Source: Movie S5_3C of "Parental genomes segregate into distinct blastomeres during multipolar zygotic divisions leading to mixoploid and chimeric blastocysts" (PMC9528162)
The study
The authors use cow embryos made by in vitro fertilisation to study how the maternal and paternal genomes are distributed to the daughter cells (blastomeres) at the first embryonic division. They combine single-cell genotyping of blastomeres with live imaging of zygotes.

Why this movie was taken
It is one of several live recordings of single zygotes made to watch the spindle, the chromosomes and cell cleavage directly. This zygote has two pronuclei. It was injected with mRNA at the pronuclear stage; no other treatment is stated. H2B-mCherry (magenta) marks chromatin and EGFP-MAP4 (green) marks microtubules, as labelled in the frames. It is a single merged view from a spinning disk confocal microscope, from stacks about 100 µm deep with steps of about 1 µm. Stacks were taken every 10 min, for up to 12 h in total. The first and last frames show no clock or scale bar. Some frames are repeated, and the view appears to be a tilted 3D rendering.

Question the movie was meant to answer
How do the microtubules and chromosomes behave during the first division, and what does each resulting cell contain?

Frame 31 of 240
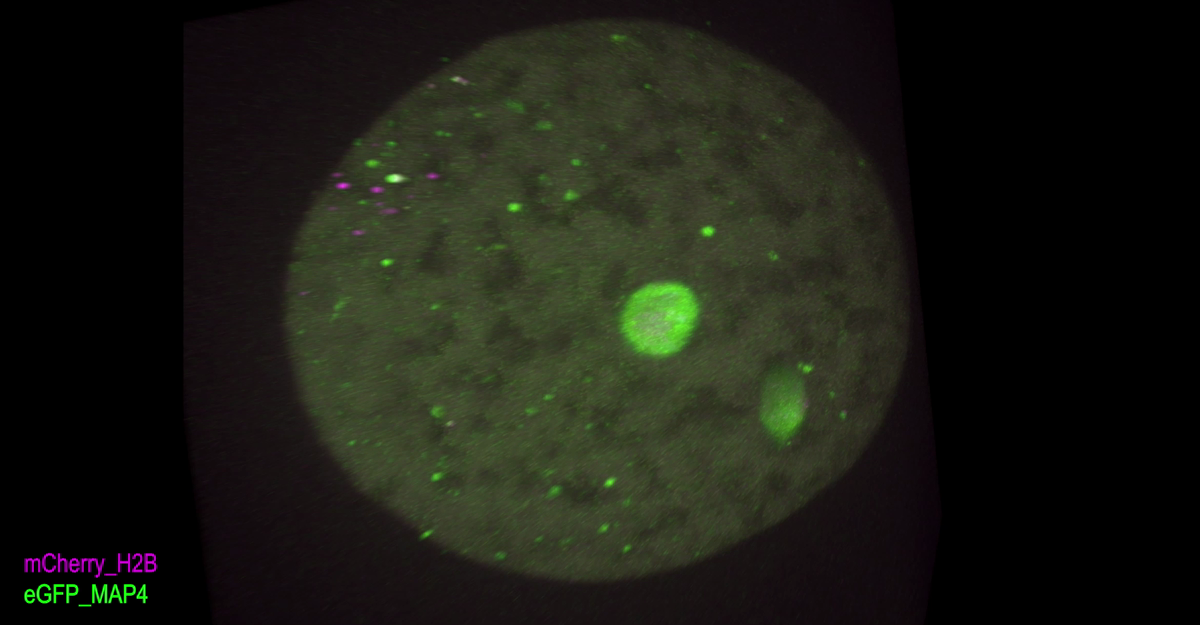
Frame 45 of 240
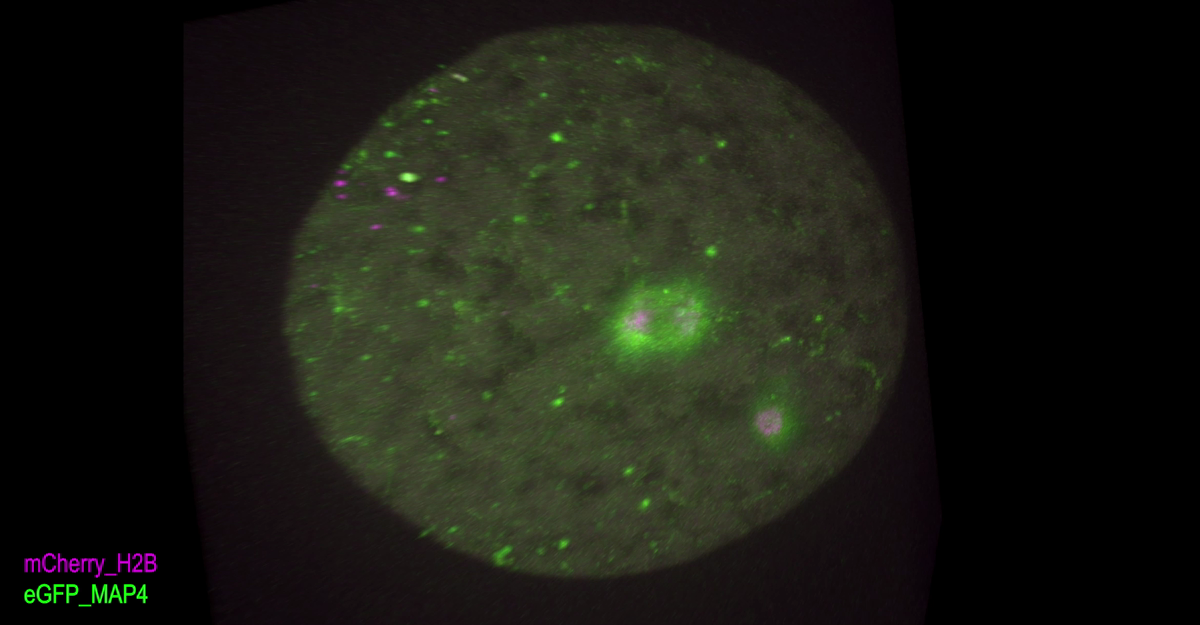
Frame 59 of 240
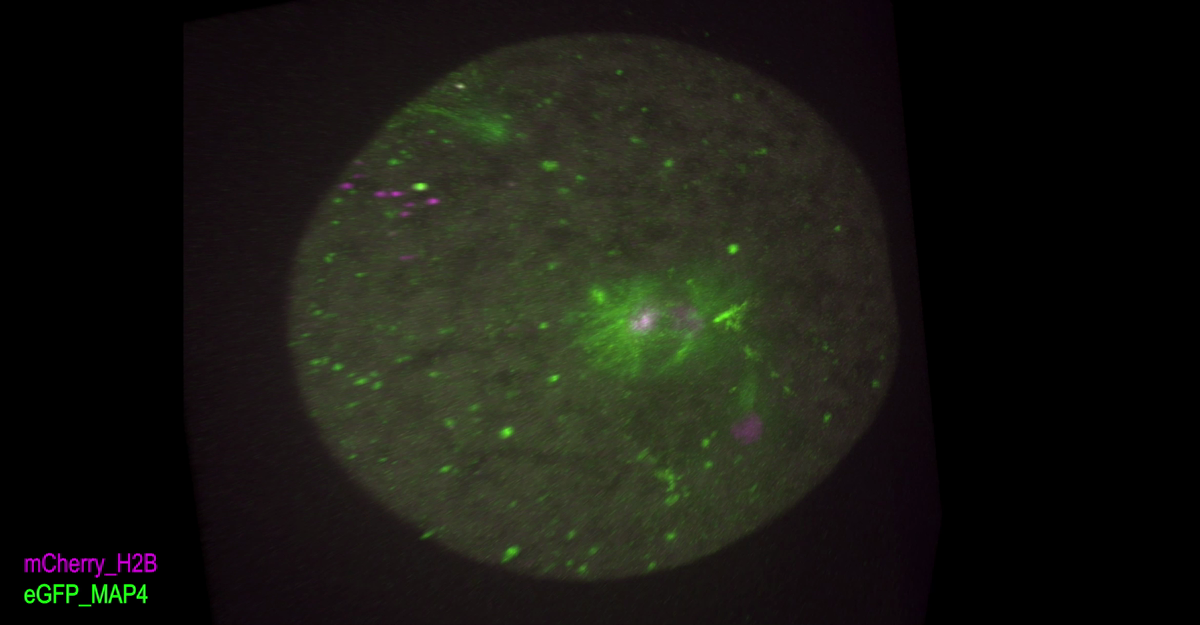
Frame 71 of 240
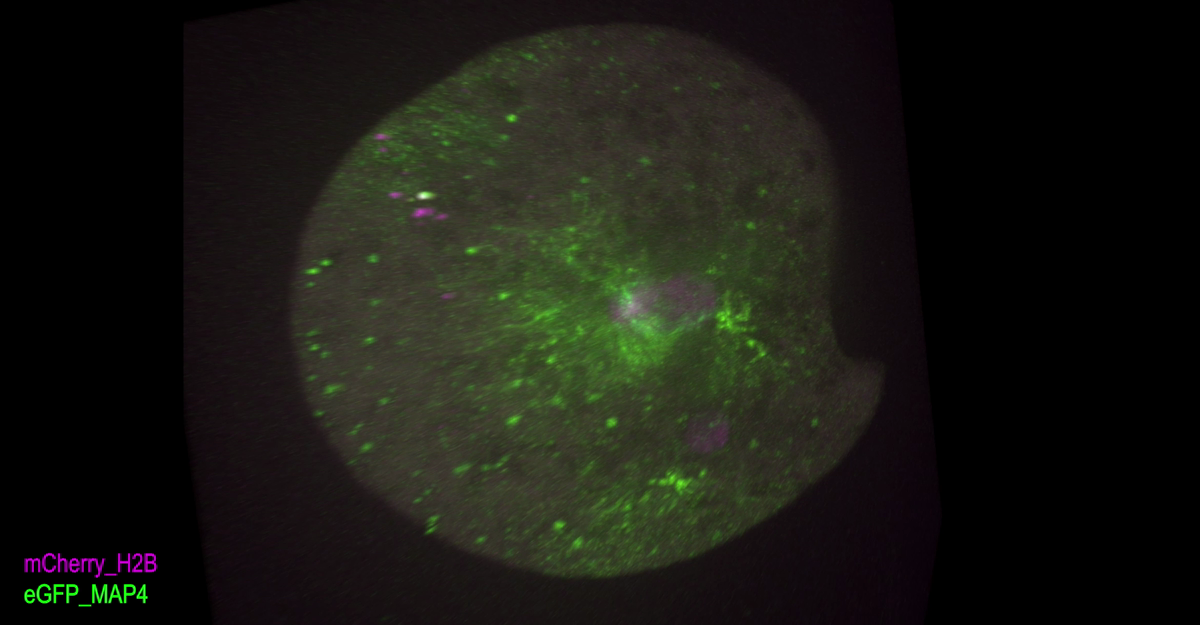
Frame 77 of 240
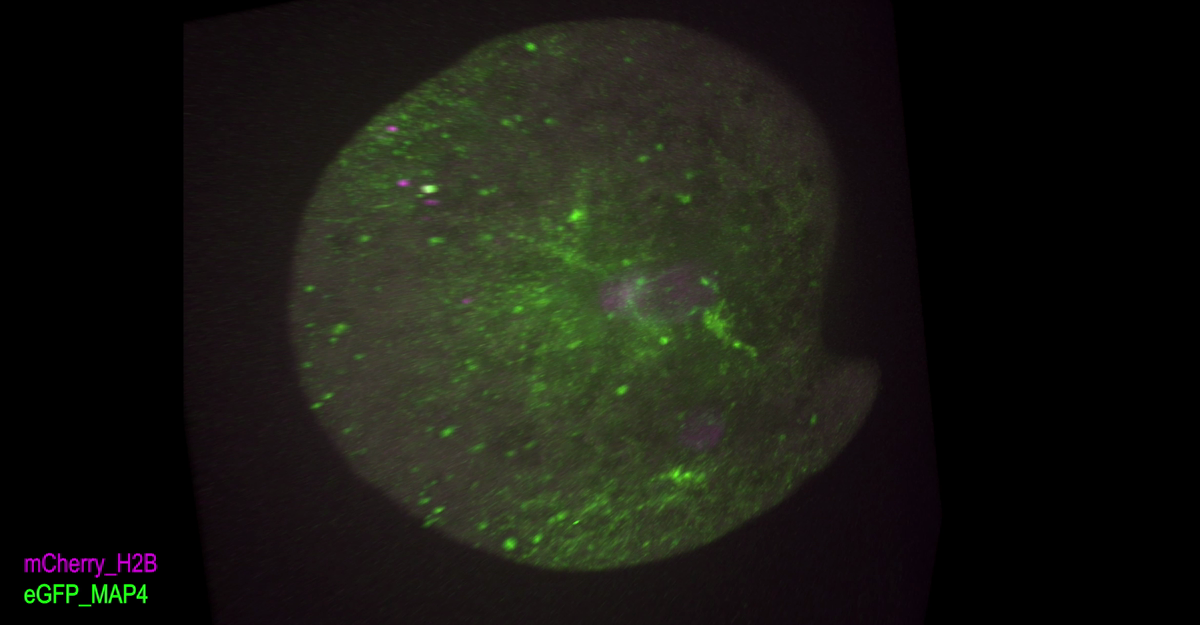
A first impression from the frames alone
Two visible pronuclei yield three chromatin groups, possibly through a hidden third pronucleus or one genome condensing in two clusters. Seen: the central pronucleus is a single round body up to frame 31. It is wider at frame 35 with H2B gathered at two sites, and by frames 41-48 it is replaced by two H2B clusters. They keep a nearly constant spacing until the nuclei swell at about frame 69. The cortical set condenses as one mass. Inference: an ordinary anaphase is unlikely, because the two clusters are already apart when the envelope is being lost. One genome may have condensed in two groups. Alternatively, two pronuclei overlapped in depth, making this a cryptic three-genome (for example dispermic) zygote. That would also bring extra centrosomes and could explain the many asters and three cells. The background states two pronuclei, so the dispermic reading is speculative.

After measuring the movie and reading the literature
The "splitting pronucleus" is an ordinary spindle in anaphase
In this one zygote, the round green body that seems to be a nucleus turning into two chromosome clumps is a division spindle already formed when the recording starts, and the two clumps are most likely its chromosomes being pulled apart, as the paper itself draws, so they give no sign of a hidden third genome.

What cannot be tested comes first: the published file is a projection without an envelope marker, depth slices or genotypes, so the number of genomes in this one zygote stays open.

The first reader saw a single round central 'pronucleus' become two chromatin clusters that were already apart as its envelope was lost, and argued that ordinary anaphase was therefore unlikely. The shape change is real. The identity of the body, and so the argument, is wrong.

The file holds 41 time points, each repeated about six times. In 6 of 6 time points before the split the central body is bright in MAP4, 1.93-2.58 times nearby cytoplasm. Nuclei do not look like this. By the same measure, pronuclei in 3 of 3 other movies that show them give 0.99-1.17 before breakdown, and daughter nuclei of this zygote give 0.93-1.09 in 8 of 8 readings, whereas spindles in S3 and S7 give 1.5-3.5. In S3 a round metaphase ball stretches from 73-80 px to 101-125 px as its chromosomes part. Here the ball, 73-81 px, becomes 92, 112 and 125 px long as two H2B groups appear 43-47 px apart. The best reading is anaphase. Against it, no flat plate is seen beforehand, and the spacing stays flat and shorter than in S3; an oblique view may explain this, but that is inference.

The paper agrees. The panel matching the start of the file is labelled +70 min after envelope breakdown, and the two-cluster panel +95 min. The heading 'Pronuclei stage' above the drawing misleads. The drawing shows one central plate giving two groups.

The cortical set is probably not one undivided mass. It lies on its own lengthening spindle, with a faint partner 52-57 px away that is weak by a peak test, 1.6-2.7 sigma. The paper draws a pair there. Two spindles could account for the asters and three cells without a third genome; that cause is untested.

A third genome is not excluded. Central spindle and nuclei are larger than cortical ones, as two-parent nuclei are in 2 of 2 three-pronucleus controls. Yet condensed central groups are no larger than the cortical mass and much smaller than S3's two-parent groups. One passage of the paper cites this movie for an additional paternal spindle; others call it two-pronucleus. I leave about 15% for three genomes, not for the first reader's reason.

Verdict: morphology partly confirmed, interpretation not supported, event already drawn in Fig. 3C; separate spindles in bovine zygotes are known (PMC8563290).

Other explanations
A. One genome condensing in two clusters at envelope breakdown: about 2%. Against: the body is MAP4-rich in 6 of 6 time points before the split, and by the paper's label breakdown was about 70 min earlier.

B. Two overlapping genomes seen as one body, e.g. two side-by-side or stacked spindles, which are common in bovine zygotes (the first reader's hidden third genome, moved to the spindle stage): about 7%. For: the view is a projection; no plate is seen; spacing is flat. Against: the two groups move apart inside one lengthening body and decondense without a further visible split. As overlapping pronuclei it is ruled out by MAP4 (0 of 3 movies).

C. Three genomes in another form: a central two-parent spindle plus a cortical one-parent spindle, as in Fig. 3D. Compatible with the best explanation and judged separately, about 15%. For: the central spindle (77x68 px) is near S3's two-parent spindle and larger than the cortical one (58x45 to 54x46 px; narrower by a half-maximum measure); reforming nuclei at tp12-15 are 46-57 px (central) against 39-44 px (cortical); late, about 80 against 52-61 px; in 2 of 2 three-pronucleus controls the two-parent nuclei are also larger (S6 52 against 38 px, S7 62 against 48 px). Against: condensed central groups (338-599 px2, tp8-9) are no larger than the cortical mass (385-574 px2) and far smaller than S3's two-parent groups (about 1030-1650 px2); the late large nucleus may be two fused or overlapped; depth and tilt confound all sizes; the paper scores two pronuclei.

D. Rendering or splice artefact: under 1%; the clusters persist over many distinct time points and are in the published panels.

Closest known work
PMC9528162 (source, opened): reports and draws this same event as a central spindle in anaphase beside a perpendicular cortical spindle. Nothing is left as new in the observation.

PMC8563290 (opened, passages only): dual spindles around the two parental genomes in bovine zygotes, clearly scored in 53 of 178 mitotic zygotes, sometimes with pronuclei more than 30 um apart. Same biology of separate spindles; it excluded polyspermy by sperm flagellum or DNA volume, which this movie cannot do; a different set of zygotes.

PMC10177215 (search opening only, not opened): bovine centrioles; background.

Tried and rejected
Counting genomes from size: spindle and nuclear sizes and condensed-group sizes point opposite ways, so not used as proof.
Bad masks: Otsu boxes for the cortical body at tp1-4 and tp7-9 (axis about 160 px) and the tp18 nucleus, MAP4 1.28. The S7 pronuclear masks first gave 2.9-4.1 and 1.32-1.36, which would have contradicted my reading; the masks were 70-150 px wide and may include asters. Remeasured with fixed discs they give 0.99-1.17. In a check the cortical discs (0.95-1.01) were mostly placed off the body, at the bad Otsu positions, and the tp5-6 discs used mixed coordinates; remeasured on the body they give 1.62-2.33. S6 ratios in a check are meaningless because its background is near zero. Half-maximum area of the right central group at tp10-11 merged with the left group.
Absolute timing: file steps do not fit the panel labels at one uniform interval (matched by eye), so only order is used.
Four searches gave no closer openly licensed match.

